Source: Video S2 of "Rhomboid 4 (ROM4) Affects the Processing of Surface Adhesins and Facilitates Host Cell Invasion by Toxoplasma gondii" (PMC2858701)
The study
The authors made conditional knockout lines of T. gondii in which the endogenous ROM4 gene is replaced and the only remaining copy, HA9-tagged, is turned down by anhydrotetracycline (Atc). ROM4 is an intramembrane protease found over the parasite surface. They test what it does during the parasite's lytic cycle and in its motility.

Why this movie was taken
It is part of the motility comparison between parasites grown with and without Atc. It shows clone cKO1 after 96 h in Atc; a companion movie shows untreated cKO1. Freshly harvested extracellular tachyzoites are in Ringer's medium on BSA-coated glass at 37 °C, with no host cells added. Transmitted light (phase-contrast microscope, 40×), a single greyscale panel with no fluorescent marker. There are 75 frames, taken about 1 s apart according to the methods and played at 7 frames per second. No clock or scale bar is visible in the frames supplied; the scale is not given.

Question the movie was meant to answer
How do individual tachyzoites move, if at all, on the coated glass when ROM4 expression is suppressed?

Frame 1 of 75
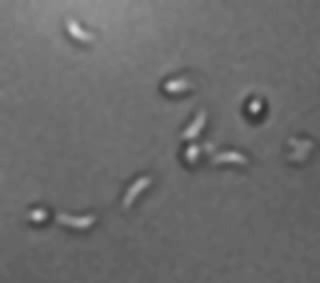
These extracellular *Toxoplasma* tachyzoites sit on BSA-coated glass with no host cell to enter, so any travel must come from their own gliding machinery. A tachyzoite has no cilia, and it does not crawl by changing shape. In other work, micronemes at its apical tip secrete adhesins such as MIC2, and myosin A beneath the plasma membrane drives these rearward along actin, pushing the cell forward. The crescent body and its spiral subpellicular microtubules shape that drive into circular gliding, helical gliding or upright twirling. Rhomboid proteases are thought to cut the adhesins within the membrane, releasing spent attachments. With ROM4 turned down for 96 h, adhesins may persist over the surface, so the test is whether parasites still grip, travel and let go in an organised way.

At the start, five parasites lie along the glass as slender crescents, their pellicle evidently keeping its normal curvature. A shorter, thicker one is probably tilted. Three compact, bright, dark-rimmed profiles could be tachyzoites standing on one end, seen down their long axis, though rounded, dying cells would look similar. The lobed body apart from them is probably debris or a damaged cell. One frame cannot show who is moving; spinning in place would favour the upright reading.

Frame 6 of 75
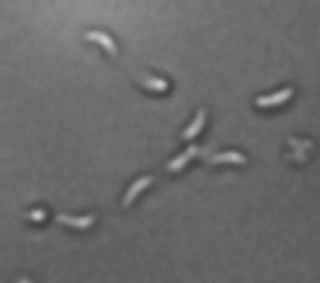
Some tachyzoites are actively turning and tipping, so ROM4 suppression has not silenced the motor, but little of this movement becomes travel along the glass. Two of the three compact cells lower into full-length tachyzoites within a few seconds, which confirms they were upright parasites rather than rounded, dying ones; the third stays upright. The central one then swings its free end through roughly 45° in two seconds while its other end stays beside its neighbours, as though held there. The short, tilted parasite also keeps swinging around one end, resembling twirling. The uppermost crescent pivots while lying flat: its successive positions share one end, around which the body sweeps roughly 200° in four seconds, mostly in two one-second jumps.

Four flat crescents remain essentially in place, so bulk flow is unlikely to drive these turns. Probably myosin is pulling on adhesins gripping only at one end, producing torque without sustained gliding. Uncut adhesins could favour that, but upright twirling also occurs in normal parasites, so six frames cannot establish a defect.

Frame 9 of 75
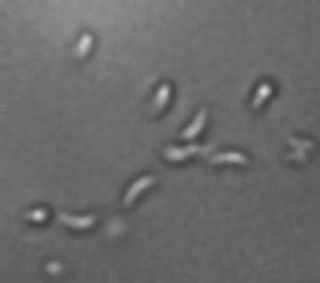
The tachyzoites keep generating turning and lifting motion without converting it into travel. The right-hand parasite shows this best: its crescent reverses curvature over two seconds, suggesting a roll about its long axis, then it rears up within a second while one end stays almost where it was. In normal helical gliding, a similar roll accompanies forward movement; here it yields no clear advance. Probably adhesion persists at that end while grip along the body fails. The central cell again swings its free end, the short tilted one continues pivoting, and the uppermost turns and tips up. The flat crescents and the upright cell stay put.

Two defocused bodies, probably parasites or debris suspended in the medium, drift past the lower parasites, so my earlier dismissal of flow was too firm: it could rock weakly tethered cells. Steady drift explains the roll less easily, leaving motor activity the likelier cause.

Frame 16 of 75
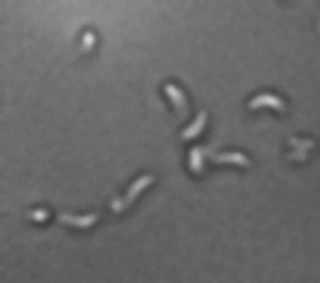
The short, tilted tachyzoite is now twirling: its fainter end, probably lifted from the glass, sweeps around while the brighter end stays nearly in place, apparently completing about one turn in six to seven seconds. One of those steps spans nearly half a turn, so its sense cannot be read, and the cell hesitates once; the other clear steps share a direction. Steady flow should push a tethered cell one way, and a suspended body crosses the field while the flat crescents hold still, so myosin-driven torque is the better explanation. The ROM4-depleted parasite can therefore still rotate around one attached end.

The central cell turns roughly 90° in the same sense, stepwise, with its inner end still beside its neighbours. The right-hand parasite lowers within a second and reorients flat without travelling. Its body contact can be regained, so my suggested failure of grip is not permanent; what is missing is conversion of contact into advance. The uppermost tachyzoite tips upright and wobbles there. None glides a body length.

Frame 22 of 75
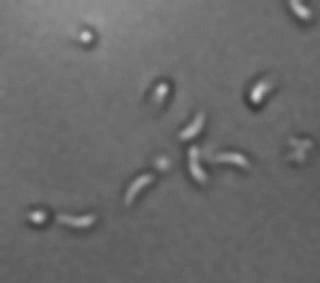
The short, tilted parasite sustains its twirl, so the motor keeps delivering torque in this ROM4-suppressed cell. Its fainter end sweeps through roughly 310° in six seconds, in one continuing sense despite uneven steps, while the brighter end wanders far less than a body length. The right-hand parasite now rears fully upright within a second, tips over, then swings its faint end about 100° in the opposite sense around a nearly fixed end. A common current would not readily turn neighbours in opposite senses, which strengthens the case for motor-driven pivoting. Probably adhesins hold each cell at one end without organising grip along the body for gliding.

The central cell lowers into a longer crescent, its inner end still held; the uppermost tips over for one second, then stands up again. A small suspended body drifts past a lower crescent without displacing it. Another parasite enters at the field's edge, too little visible to tell gliding from pivoting.

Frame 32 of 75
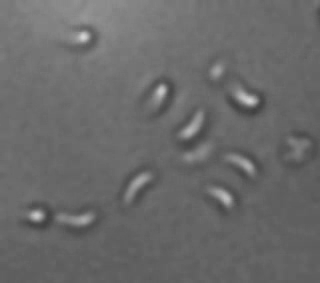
The central tachyzoite breaks free of its cluster and moves about one body length in seven seconds, so suppressing ROM4 does not wholly prevent displacement. It first withdraws roughly along its long axis, then tips, swings flat and shifts again. A suspended body brushes past the cluster just before the release, so a nudge cannot be excluded, but that body drifts on broadly the opposite way and the current did not carry the cell. Probably the motor pulled it off its anchorage, yet this stop-and-turn path is not sustained gliding. Its departure exposes a faint, crescent-like body, perhaps a parasite ghost or residue, so its inner end may have been stuck there rather than to glass, and its earlier lengthening may have been partly overlap.

The neighbouring flat crescent then turns slightly and shifts a fraction of its length. The short, tilted parasite completes another turn around its bright end, then pauses; the uppermost swings its faint end about 180° in the opposite sense. The right-hand parasite also reorients around one end. Torque remains common, organised travel rare. The two lower-left crescents and their upright neighbour stay put.

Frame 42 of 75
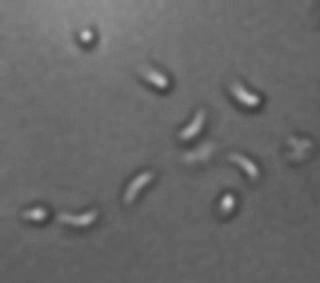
The freed tachyzoite does not go on to glide; it converts its activity into standing on one end. Within two seconds it tips up, then leans toward the neighbouring crescent, and by the fifth second it is upright, staying there with only a slow shift well short of a body length. Its release was therefore a brief displacement rather than the start of a gliding run. Probably whichever end meets the glass holds firmly while the rest detaches.

The short, tilted parasite keeps twirling, its faint end passing through more than one and a half turns in ten seconds in one sense, while the bright end wanders only slightly. Myosin-driven torque evidently persists. The right-hand cell reverses its curvature once, then returns within a second or so and stays put, so that roll yields no advance. The uppermost parasite tips over briefly and stands again. The flat crescents hardly move. A suspended body drifts on past the two upper twirling cells and out of the field without shifting their bases, so the current persists but does not carry attached cells. No cell glides, though only comparison with untreated parasites can assign this to ROM4 loss.

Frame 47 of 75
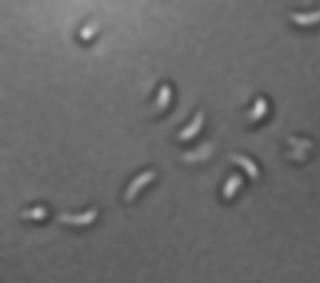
Single-end pivoting still dominates: these ROM4-suppressed tachyzoites develop torque without gliding. The right-hand cell now behaves like its twirling neighbour. Its faint end swings through roughly a quarter turn or more around a nearly fixed bright end, then it rears up, so twirling is a state several cells can enter. The short, tilted parasite turns in the same sense, covering most of a right angle in two seconds before pausing. The uppermost cell tips repeatedly, too fast to tell its direction at this sampling.

The freed parasite leans onto the adjacent crescent, swings away, then leans back within two seconds. These excursions bracket its former standing place, suggesting rocking about an anchored base rather than travel, though a tug from its neighbour is possible.

At the field's edge, another parasite brings most of its body into view within a second, then nearly stops. Probably it fell flat or pivoted in; a brief glide cannot be excluded. The other flat crescents stay put.

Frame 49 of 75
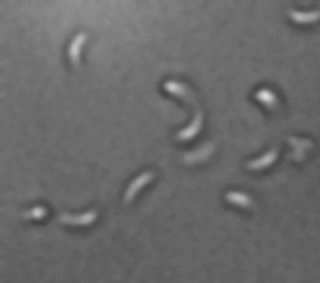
The ROM4-suppressed tachyzoites still rotate vigorously, and now a parasite that had been lying flat also becomes active. The parasite leaning on it swings away, and in the same second this crescent rears up; a second later it lies flat again, its heading and curvature changed and its body displaced about half a length toward the debris. It may have rolled under its own motor or been dislodged as its neighbour pulled away. It shows no directed glide.

The departing parasite's successive positions share one end point, and its body sweeps about 280° around it in two seconds if each step took the shorter arc. That supports my earlier anchored-base reading over tugging, although one-second sampling leaves the sense uncertain.

The two upper twirling cells each swing the faint end roughly a quarter turn in the same sense, their bright ends shifting little. The uppermost parasite stands, then falls flat. Probably adhesion is repeatedly lost and regained along the body, while the grip at one end persists. The lower-left parasites stay put.

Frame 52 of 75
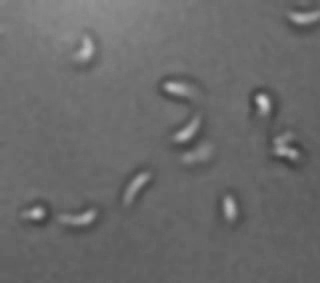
The crescent that had been knocked or rolled from rest now makes the closest thing to a glide so far. It advances mostly along its long axis, about two-thirds of a body length in three seconds, and its curvature flips on the way, as in a helical-gliding roll. With its earlier shift, this makes roughly one body length in the same direction, so my "no directed glide" was premature. Myosin probably drove it with several adhesive contacts engaged. The run ends against the lobed debris, whose outline then shifts toward the parasite, so a sticky tether pulling it in remains possible.

The freed parasite keeps twirling: its body sweeps about 295° around one fixed end, each step taking the shorter arc in the same sense, which makes sustained rotation more likely. The uppermost cell swings through most of a right angle, then tips up. The short, tilted parasite nearly pauses, and the right-hand cell lowers and rears again. ROM4-suppressed cells can therefore advance briefly, but pivoting still prevails.

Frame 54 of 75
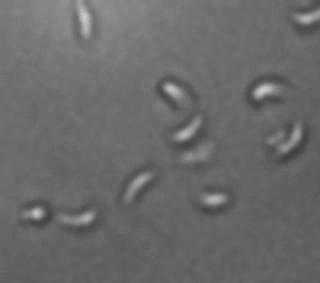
The brief run has given way to pivoting, so these ROM4-suppressed tachyzoites still produce thrust but are turned by whichever end stays attached. The crescent that reached the lobed debris now swings its outer end through roughly 80° in two seconds and settles flatter, while its inner end stays against the debris, which moves slightly. That contact probably holds it as a tether, though motor drive and elastic recoil are hard to separate.

The freed parasite sweeps about 250° around one end if each step took the shorter arc. The right-hand cell lowers and turns its faint end nearly a right angle in the same sense; the short, tilted one rears upright, then tips back almost to its former heading.

The uppermost cell falls flat on the far side of its base, then swings about 30°. Its three positions meet at one end, so the first step is an end-over-end flip of roughly 150° rather than a slide, and its grip at that end has held. The other flat crescents hardly move.

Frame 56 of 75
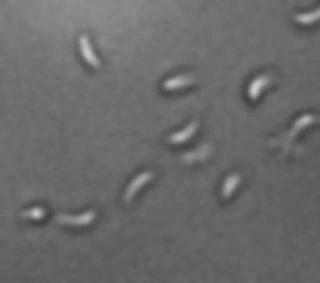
The parasite caught on the lobed debris now pulls outward against it, which suggests that the two are physically joined and that thrust persists with ROM4 suppressed. Its crescent straightens in one second, and by the next its outer end has advanced well under a body length, with a faint, thin strand running back into debris that has spread and dimmed. The motor is probably stretching sticky material; recoil alone would not readily pull the cell away, though the strand could include the parasite's own lifted rear.

The crescent beside the faint, ghost-like body is no longer still: it has crept about a third of its length, mostly along its long axis, in the last six seconds. The tilted neighbour's swinging end came close to its tip and may have pushed it, or it may be sliding under its own motor.

The uppermost cell's positions still share one end, around which its body sweeps roughly 190° if each step took the shorter arc. The freed parasite turns about 235° in the same sense. The short, tilted cell rotates about 50° that way; the right-hand cell swings about 65°, then partly back. Grip at one end continues to turn thrust into rotation. The lower-left parasites stay still.

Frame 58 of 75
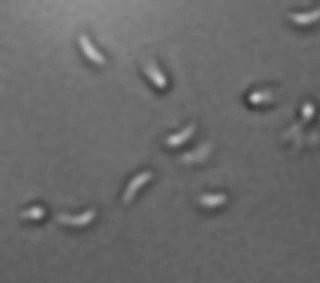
The parasite joined to the lobed debris now tows its load briefly, then stands on one end. As it shortens and rears fully upright within two seconds, the debris shifts after it by about half a body length. The cargo trailing the cell fits motor-driven pulling better than recoil of a fixed tether, though a relaxing strand could contribute. Faint strands remain beside the upright cell, so they were not simply its lifted rear.

The crescent beside the ghost-like body keeps creeping the same way and now lies about half its length from where it rested. Its tilted neighbour has swung clear of it, so a push from that cell is no longer a sufficient cause.

The freed parasite's successive positions again share one end, but its body sweeps only about 130°, roughly half its recent pace; these smaller steps make one continuous sense of rotation more secure. The short, tilted cell rears, then lowers, its faint end turning about 110° in that sense, while the right-hand cell turns roughly 45° in the opposite one. Opposed turns again argue against a common current. Probably one-end adhesion converts thrust into torque with ROM4 suppressed. The uppermost cell pivots slightly; the lower-left parasites stay still.

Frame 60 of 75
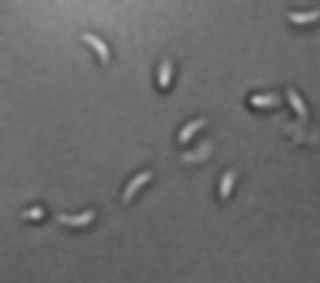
The crescent beside the faint, ghost-like body now reverses its creep, so with ROM4 suppressed a flat cell can move back and forth without net travel. After pausing for a second, it flips its curvature and jumps about 0.4 of its length back along its long axis, almost to where it rested before the ten-second slide. The roll resembles one step of helical gliding, but the return to the start fits pendulum-like movement, reported in other work when actin flow is disturbed (PMC11631758), or recoil of a stretched attachment. The uppermost cell reverses its curvature too, but its ends hardly move, so rolling alone does not guarantee advance. Probably the difference lies in how adhesive contacts engage along the body.

Pivoting still dominates. The freed parasite sweeps about 250° around one end if each step took the shorter arc, while the short, tilted cell turns about 40° in the opposite sense. The parasite by the lobed debris falls flat within a second, with its lower end still near its standing place; the debris no longer clearly follows. The right-hand cell swings out, then back as it lowers. The lower-left parasites stay still.

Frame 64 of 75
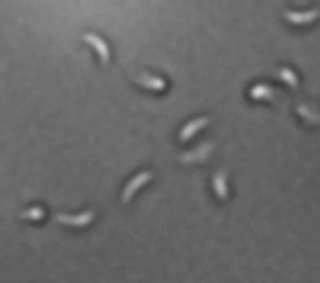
The motor still generates both torque and pulling force in these ROM4-suppressed tachyzoites. The parasite by the debris retreats over four seconds, moving its far end about two-thirds of a body length before it rears up. The debris follows by a similar distance, first as a beaded strand at the cell's trailing end, then gathered into a faint crescent. So the two were still joined when I said the load no longer followed. That crescent outline hints that the debris is a collapsed parasite. By the end they look separate, so the link has probably slackened or broken. Strand recoil may help move the debris.

The freed parasite's successive positions all meet at one end. After a near-reversal of ambiguous sense, it turns about 70° each second for three seconds, a steady rotation that fits motor-driven twirling. The short, tilted cell swings its faint end about 90° the same way. The right-hand cell falls flat, then rears within a second without advancing. The uppermost and lower-left parasites hold still.

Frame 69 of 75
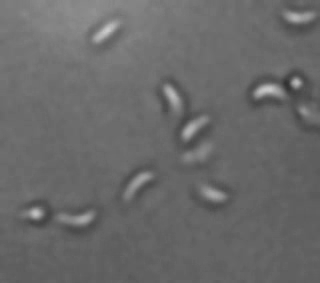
The freed, ROM4-suppressed tachyzoite now shows the clearest twirl of the movie: its body makes a full turn around one fixed end in four seconds, regains its starting heading, then turns about 60° further. Every sampled step fits one sense despite uneven pace, and a steady current could not drive a tethered cell through a full circle.

The short, tilted cell turns the same way, its faint end swinging about 130° around the bright one as it lowers to full length. The right-hand cell falls flat, turns some 60° in that sense, then rests without advancing. A shared sense fits a twist set by the parasite's chiral cytoskeleton, though earlier turns were mixed.

The parasite by the debris falls flat, then stands upright for the last four seconds. The debris stays behind, supporting a slack or broken link. The uppermost cell first shifts its base by about a quarter of its length, so its grip there is not permanent, then rears and drops flat on a new heading. Its positions again share one end, around which it has turned roughly 80°, so this is another pivot rather than a slide. Probably persistent one-end adhesion still diverts thrust into torque.

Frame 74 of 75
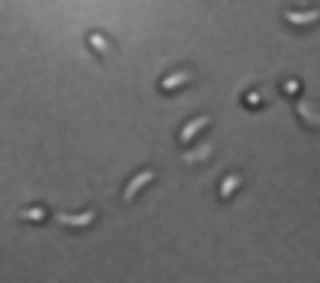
The tachyzoites end as they have been throughout, with working motors that yield rotation around one attached end rather than travel. The uppermost cell now shows this best. It pauses flat, then its body sweeps roughly 270° in four seconds around one end, rearing and lowering on the way. The short, tilted parasite swings its faint end about 90° in the same sense.

The freed parasite barely turns for two seconds, then jumps between headings that still share one end. Those steps are too large to separate a swing out and back from a full turn. The right-hand cell lifts its body over three seconds and stands where one of its ends lay flat. The parasite by the debris remains upright without pulling it, and the lower-left cells stay still.

In other work, tachyzoites twirl on their posterior end. Probably, with ROM4 low, uncut adhesins over the surface blunt the front-to-back organisation that gliding needs, but this movie shows neither cell polarity nor adhesins, and only the untreated companion can show how much is abnormal.

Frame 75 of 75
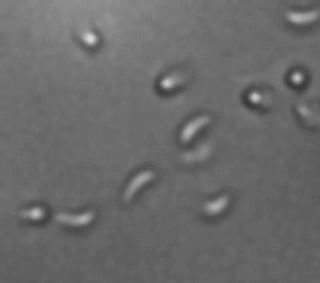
The ROM4-suppressed parasites finish still active but anchored, with nearly all their movement being rearing or swinging around one end. In this last second the freed tachyzoite turns almost end-for-end, by roughly 155°, and its two positions meet at a common end. That fits its repeated twirling, though the sense is ambiguous in one step. The uppermost cell rears up close to where one end lay, and the short, tilted parasite lifts its faint end while the bright end stays put.

The upright parasite nearest the faint, collapsed body shifts about a third of a body length without lying down, and that body does not follow, so any link between them bears no obvious load. Its upright neighbour starts to tip over a nearly fixed base. The flat crescents remain still.

Over 75 frames most active cells have twirled around nearly fixed bases and the freed cell has moved about two body lengths. The parasite that met the debris is the exception, ending about three body lengths from its start after interrupted bouts with changing direction. Probably adhesion at one end outlasts contact along the body; whether ROM4 loss causes this needs the untreated comparison.

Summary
Tachyzoites move by pulling surface adhesins rearward with a myosin motor, and useful travel requires grip to form, shift and release in order. In these ROM4-suppressed parasites the motor plainly works, but mostly produces rotation around one attached end. From 0 to 5 s, upright cells lowered and others pivoted; the uppermost cell swung or stood within about a quarter body length of one spot throughout. By about 8–21 s the short, tilted cell was twirling, and it continued intermittently to the end. The central cell broke free at about 25–31 s, moved about a body length and stood up; from about 46 s it twirled, making roughly six turns by 68 s if each step took the shorter arc, with the clearest turn at 63–67 s.

One flat crescent rolled at about 47 s, reached the debris by 50 s, then pulled it along in short steps until about 63 s. It ended about three body lengths from its start, in interrupted steps with changing direction. Another flat crescent crept half its length over about ten seconds, then jumped back (frames 50–61). The lower-left cells barely moved. Probably one-end adhesion outlasts contact along the body.

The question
With ROM4 suppressed, most active tachyzoites rear, swing or twirl around one end and travel little. Frames 16–22 and 64–69 show this best. Displacement still occurs in short bouts: frames 26–32 for the freed cell, and 47–64 for the parasite that met the debris, whose travel may include pulling by sticky material. I saw no sustained circular or helical glide.

In the untreated cKO1 companion, at least two parasites run several body lengths along curved paths, while others stay local; in treated cKO2, active cells mostly turn around nearly fixed bases. The contrast agrees with ROM4 loss impairing travel, and other work reports MIC2 accumulating on the surface when ROM4 is depleted (PMC3406075). But this is about ten cells in one field, with no adhesin or polarity markers, so the link needs counts across many fields.

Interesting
First, a parasite dragged the lobed, possibly collapsed body (frames 54–64). Uncleaved adhesins might leave surfaces sticky, but lysed-cell residue would stick too. The linkage is fairly certain, its cause not. Staining for MIC2 and membrane, with and without Atc, would separate these.

Second, the two most persistent twirlers turned almost always in one sense, counterclockwise as displayed, but the right-hand cell turned both ways (frames 16–22, 56–58). Other work describes clockwise twirling on the posterior end (PMC3906025), but the viewing side here is unknown. Cells may attach by either end, or swing back passively. I am moderately sure of the opposed turns, limited by one-second sampling. Faster imaging with an apical marker would test it.

Third, resting cells differed: two flat crescents became active late (frames 47–49 and 50–61), while two lower-left crescents stayed still. A swinging neighbour came close to each active one and might have dislodged it, whereas calcium-triggered microneme secretion or uneven ROM4 loss could also explain the difference; this is speculative. Calcium imaging, followed by HA staining of the same cells, would help.

